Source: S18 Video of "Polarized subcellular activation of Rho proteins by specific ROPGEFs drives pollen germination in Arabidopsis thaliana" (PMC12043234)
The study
The authors germinate Arabidopsis pollen grains in vitro on solid germination medium and use live confocal imaging and mutants to ask what ROPGEFs, the activators of the small GTPases called ROPs, do when a pollen grain forms a pollen tube.

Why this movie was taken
It shows the ROP activity sensor in the wild-type background (Col-0); a companion movie shows it in a gef8 mutant. The pollen expresses CRIB4-mCit, the ROP-binding CRIB domain of RIC4 fused to the yellow fluorescent protein mCitrine, under a GEF12 promoter fragment. The CRIB domain binds active, GTP-bound ROPs, so where the yellow signal lies is used to indicate where ROPs are active. Single panel, one fluorescence channel, with one main grain in view and part of another at the top edge. The printed clock runs from -15.0 to 5.0 min, about 30 s per frame; the authors set time 0 at the first frame with a visibly emerged pollen tube. Scale bar 10 µm.

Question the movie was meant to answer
How is the active-ROP sensor distributed in the pollen grain over time, and does that distribution change around germination?

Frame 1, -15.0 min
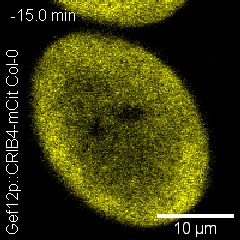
The Arabidopsis pollen grain is a vegetative cell that carries two sperm cells inside a tough patterned wall. Once hydrated, it must choose one site on its surface and push out a tube there by tip growth. In growing pollen tubes, ROP GTPases mark the growing membrane domain: ROPGEFs load them with GTP, and active ROPs steer actin and vesicle delivery, so secretion and wall loosening stay local. CRIB4-mCit binds ROP-GTP, so local ROP activation should draw the sensor from the cytoplasm to that patch of membrane. The experiment asks whether such a patch appears before the tube does, and so whether ROP activity could mark the exit site.

Fifteen minutes before emergence, this grain is still a smooth, closed oval with no bulge, and its ROP activity shows no obvious focus. The sensor fills the cytoplasm as a mostly unbound pool. It is stronger in a broad peripheral zone, particularly along the flanks and around one end, but this zone is microns deep and lacks a sharp membrane line, so it probably reflects the distribution of cytoplasm more than ROP binding. The dimmer centre, with a few dark pockets, is probably where vacuoles, storage bodies or the sperm cells and vegetative nucleus exclude the sensor; this single channel cannot distinguish them.

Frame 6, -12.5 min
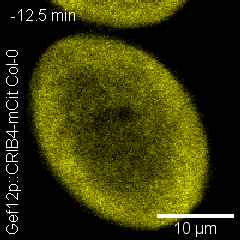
The grain has not yet set up a visible ROP-active domain: over these two and a half minutes, CRIB4-mCit gathers at no single spot on the membrane, and the wall outline stays a smooth oval. The sensor still lies in a peripheral belt microns deep, which keeps the same evenness around the grain and the same contrast with the dim interior, a little over twice as bright as the centre. Since the belt lies on both flanks and around the ends, it points to no exit site, which fits cytoplasm packed around a sensor-poor centre better than local ROP activation.

Inside, the smaller dark pocket loses its distinct outline while the larger one persists but shifts by about 1 µm. The vegetative cell's contents are probably moving slowly through the optical section, as expected of a hydrated, metabolically active grain, although a slight focus drift could do the same.

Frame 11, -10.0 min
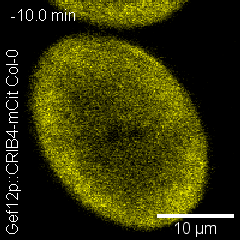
The grain shows the first, faint sign of polarity: from about -12 to -11 min CRIB4-mCit begins to edge the plasma membrane on one stretch of the flank near the neighbouring grain. The stretch is a few microns long and only about 20–30% brighter than the cytoplasm just beneath it, hard to see in a single noisy frame, but it lies in the same place from frame to frame and nowhere else on the grain. A narrow ridge at the membrane is what weak local ROP activation would give, and differs from the deep peripheral belt, which stays broad on both flanks. The wall shows no bulge.

The interior also starts to move. The sensor-poor pocket, which often appears as two neighbouring lobes, holds its distance from the neighbouring grain until about -11.5 min and then moves roughly 2–3 µm away from it, becoming more diffuse, while the grain outline stays in place. That makes sideways sample drift unlikely and supports slow movement of the vegetative cell's contents, probably driven by actin, although a small focus change could contribute. The lobes could be the two sperm cells, which would exclude a sensor made in the vegetative cytoplasm, but vacuoles would look similar.

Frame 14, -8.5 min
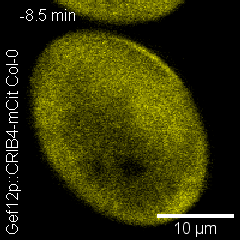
The grain is breaking symmetry. By -8.5 min the faint CRIB4-mCit edge becomes a thin, sharp line along about 7 µm of the plasma membrane, on the flank near the neighbouring grain, and no other part of the membrane has one. It builds up over about a minute, from roughly 1.3 times the underlying cytoplasm at -9.5 min to 1.5 at -9.0 and 1.7 at -8.5 min, as expected if ROPGEFs are loading more ROPs with GTP there, perhaps with positive feedback. Since the rise is already under way in the grainier images, a cleaner image at -8.5 min does not explain it, although the grain also shifts by a few tenths of a micron. The wall still shows no bulge, so whether this patch becomes the exit site remains open.

The vegetative cell's interior reorganises at the same time: the paired sensor-poor lobes move about 4 µm away from this flank and spread slightly apart, while sensor-rich cytoplasm fills in behind the patch. Retreat of the lobes and the first faint edge began within about a minute of each other, so the movie cannot say which leads; cytoplasmic polarisation and ROP activation seem to develop together.

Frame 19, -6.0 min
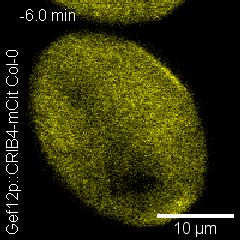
The ROP-active domain is now a maintained membrane patch: CRIB4-mCit stays at this flank for two and a half minutes at about 1.7 times the cytoplasm beneath it. The patch is not fixed, however. It first reaches farther along the membrane away from the neighbouring grain, to about 8 µm, then its end nearest that grain fades from about -6.5 min, leaving a shorter line of roughly 5 µm centred about 3 µm farther along. The grain's outline does not turn in this time, so active ROP is probably being gained at one edge and lost at the other, as ROPGEF activation competes with inactivation or removal; a roll out of the image plane or a focus change could still contribute. No bulge has formed.

The paired sensor-poor lobes retreat about 2 µm farther toward the opposite end and nearly merge, while sensor-rich cytoplasm still occupies a broad region behind the patch. This sustains the cytoplasmic asymmetry, probably through actin-driven movement.

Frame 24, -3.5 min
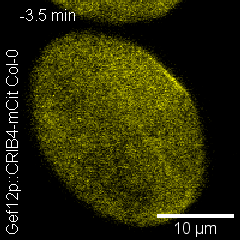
The grain is holding its ROP-active domain at one site. CRIB4-mCit keeps a continuous membrane line of about 5–6 µm on the same flank, centred where it had settled by -6 min, and the stretch it left nearest the neighbouring grain is not clearly regained. The line does not strengthen: it slips from about 1.7 to 1.5–1.6 times the cytoplasm beneath it. This suggests a balance, with ROPGEFs still recharging ROPs at about the rate that inactivation and removal empty the patch. The wall shows no bulge, so any secretion or wall loosening has not yet deformed it visibly.

Inside, the sensor-poor pocket near the opposite end shrinks, shifts sideways and becomes diffuse from about -4.5 min, leaving the cytoplasm more even. It has probably moved out of the optical section or broken up. The patch persists regardless, so it does not depend on that pocket's position.

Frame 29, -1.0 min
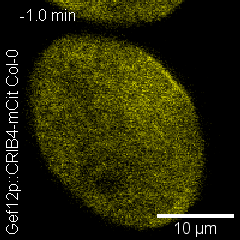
The grain keeps its ROP-active domain at the same flank until one minute before emergence: since about -6 min the patch has held one position, with CRIB4-mCit in a membrane line roughly 6 µm long. Its contrast dips a little around -3 to -1.5 min, to about 1.4 times the cytoplasm beneath it, largely as that cytoplasm brightens, and the line is still distinct at -1.0 min. The wall there has not moved: no bulge and no measurable rounding, so ROP activity has been focused for many minutes without visibly deforming the grain.

Sensor-rich cytoplasm builds up again in a broad wedge behind the patch, probably through actin-driven movement that could bring secretory material to this site. A second sensor-rich area near the end farther from the neighbouring grain brightens and then weakens without a membrane line, so it is probably cytoplasm rather than a rival ROP domain. A sensor-poor pocket is distinct again near that end and shifts about 2 µm toward the flank opposite the patch; if it is the earlier one, that pocket had not broken up.

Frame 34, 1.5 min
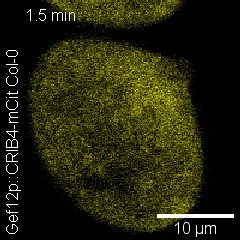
The grain germinates at the flank where CRIB4-mCit had formed a sharp line for about nine minutes, after a faint edge there for some minutes before that, so local ROP activity preceded the outgrowth and predicted its site. The membrane line stays distinct through 0.5 min. The authors' clock places emergence at 0.0 min, but in this section the wall does not move until 1.0 min, when the flank turns clearly angular, pushed out by about 0.7 µm, with a short sensor line on one side of the corner. By 1.5 min it bulges a little over 2 µm near the middle of the former patch, on a base of about 5 µm. This fast yielding after a long quiet phase suggests that turgor pushes out a wall weakened by local secretion.

The new bulge is dim and shows no membrane line. Active ROP may have dispersed as the membrane expanded, but a tip curving out of focus would look the same. Sensor-rich cytoplasm concentrates just behind it, while sensor-poor pockets stay toward the opposite end, so the cytoplasm remains polarised toward the exit.

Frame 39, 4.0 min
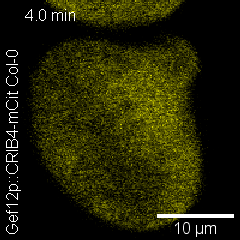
The grain is turning its bulge into a young pollen tube: the outgrowth pushes 2–3 µm farther out from the same site and becomes a rounded dome about 5 µm wide, with a concave neck on both sides. Growth is thus confined to the exit while the surrounding wall resists turgor. The edge advances most between 1.5 and 2.0 min, more slowly to 3.0 min, and hardly at all after that. This may reflect an initial wall rupture followed by slow bulging, though a tip rising into the section could contribute. In other Arabidopsis pollen a slow, rounded bulge also comes first, expands before vesicles pack its far end, and was read as largely turgor-driven (PMC4404733).

CRIB4-mCit does not rebuild the line seen before emergence: the dome's edge is no brighter than its interior. The dome fills from very faint to about half the brightness of the broad sensor-rich wedge behind it, probably because more of it comes to lie in the section as it swells. That wedge extends deeper along the flank, while the pockets toward the opposite end become diffuse.

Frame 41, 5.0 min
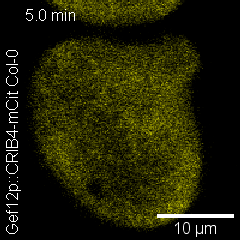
The young tube barely lengthens in this last minute: its dome advances at most a few tenths of a micron, little more than the slight shift of both grains, so the fast initial bulging has given way to slow growth or a pause. The neck stays narrow, so the outgrowth remains confined to the exit.

CRIB4-mCit still forms no clear line at the dome's membrane. In established pollen tubes active ROP marks the apex; here that domain may not yet be re-established, or may lie outside this section.

The sensor-rich wedge behind the dome weakens and evens out, while both flanks toward the opposite end brighten around a dim interior and a small, sharp pocket, possibly a vacuole. Cytoplasm is probably redistributing. Overall, the clearest focus of active ROP precedes germination, at the future exit site, though one grain cannot show that it is required.

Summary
A pollen grain's vegetative cell must choose one site to push out its tube. ROPGEFs load ROPs with GTP, and active ROPs are known from growing tubes to direct secretion. CRIB4-mCit binds ROP-GTP, so a membrane line of sensor reports local ROP activity. From -15.0 to about -12.5 min the grain shows no such focus: the sensor fills the cytoplasm, strongest in a deep peripheral belt. From about -12 to -11 min a faint edge appears on one flank, and by -8.5 min it is a sharp line about 7 µm long, while sensor-poor pockets move away and sensor-rich cytoplasm fills in behind it. The patch shifts about 3 µm along that flank by -6 min, then holds its place without strengthening. The authors place emergence at 0.0 min; here the flank turns clearly angular at 1.0 min and bulges a little over 2 µm by 1.5 min. Turgor probably pushes out locally weakened wall. The bulge becomes a necked dome about 5 µm wide, which barely advances after 3.0 min and has no membrane line.

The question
The sensor distribution does change around germination. CRIB4-mCit is cytoplasmic with no membrane focus at -15.0 and -12.5 min, faintly edges one flank by -10.0 min, lines it sharply from -8.5 min, and is still there at -3.5 and 0.5 min. The tube emerges at that flank at 1.0–1.5 min. Afterwards the sensor is mainly cytoplasmic: a broad wedge lies behind the dim bulge at 1.5 min and evens out by 5.0 min. The movie answers clearly, for this grain, that a focus precedes and predicts the exit. It answers only partly what follows, because the tip may lie outside the section. It cannot show that ROP activity is required. The one gef8 grain in the companion movie has only a faint, brief line, clearest from about -7.5 to -5.5 min, yet it still puts out a tube.

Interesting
1. The faint membrane edge and the retreat of the sensor-poor pockets begin within about a minute of each other, so ROP activity and cytoplasmic polarity may reinforce one another rather than one simply following. I am fairly sure of both onsets and unsure of their order, because the early line is close to the noise. Co-imaging sperm, vacuole and actin markers in 3D, with latrunculin treatment, would test it.

2. The line is lost as the wall yields and is not rebuilt by 5.0 min. Active ROP may be diluted or inactivated during membrane expansion, then re-established later. I have low to moderate confidence, since focus and an overall signal that falls by nearly half could hide it. Fast z-stacks alongside a membrane marker and an inert cytosolic mCitrine, followed for longer, would separate these.

3. The bulge advances quickly from about 1.0 to 2.0 min, then slows and nearly stops by 3.0 min. This suggests abrupt wall rupture followed by slow bulging; in other Arabidopsis pollen bulges expand before vesicles gather at their far end, which was read as turgor-driven (PMC4404733). I am fairly sure of the slowing in this section, less of the cause. Wall staining, osmotic shifts and secretion inhibitors could test it.

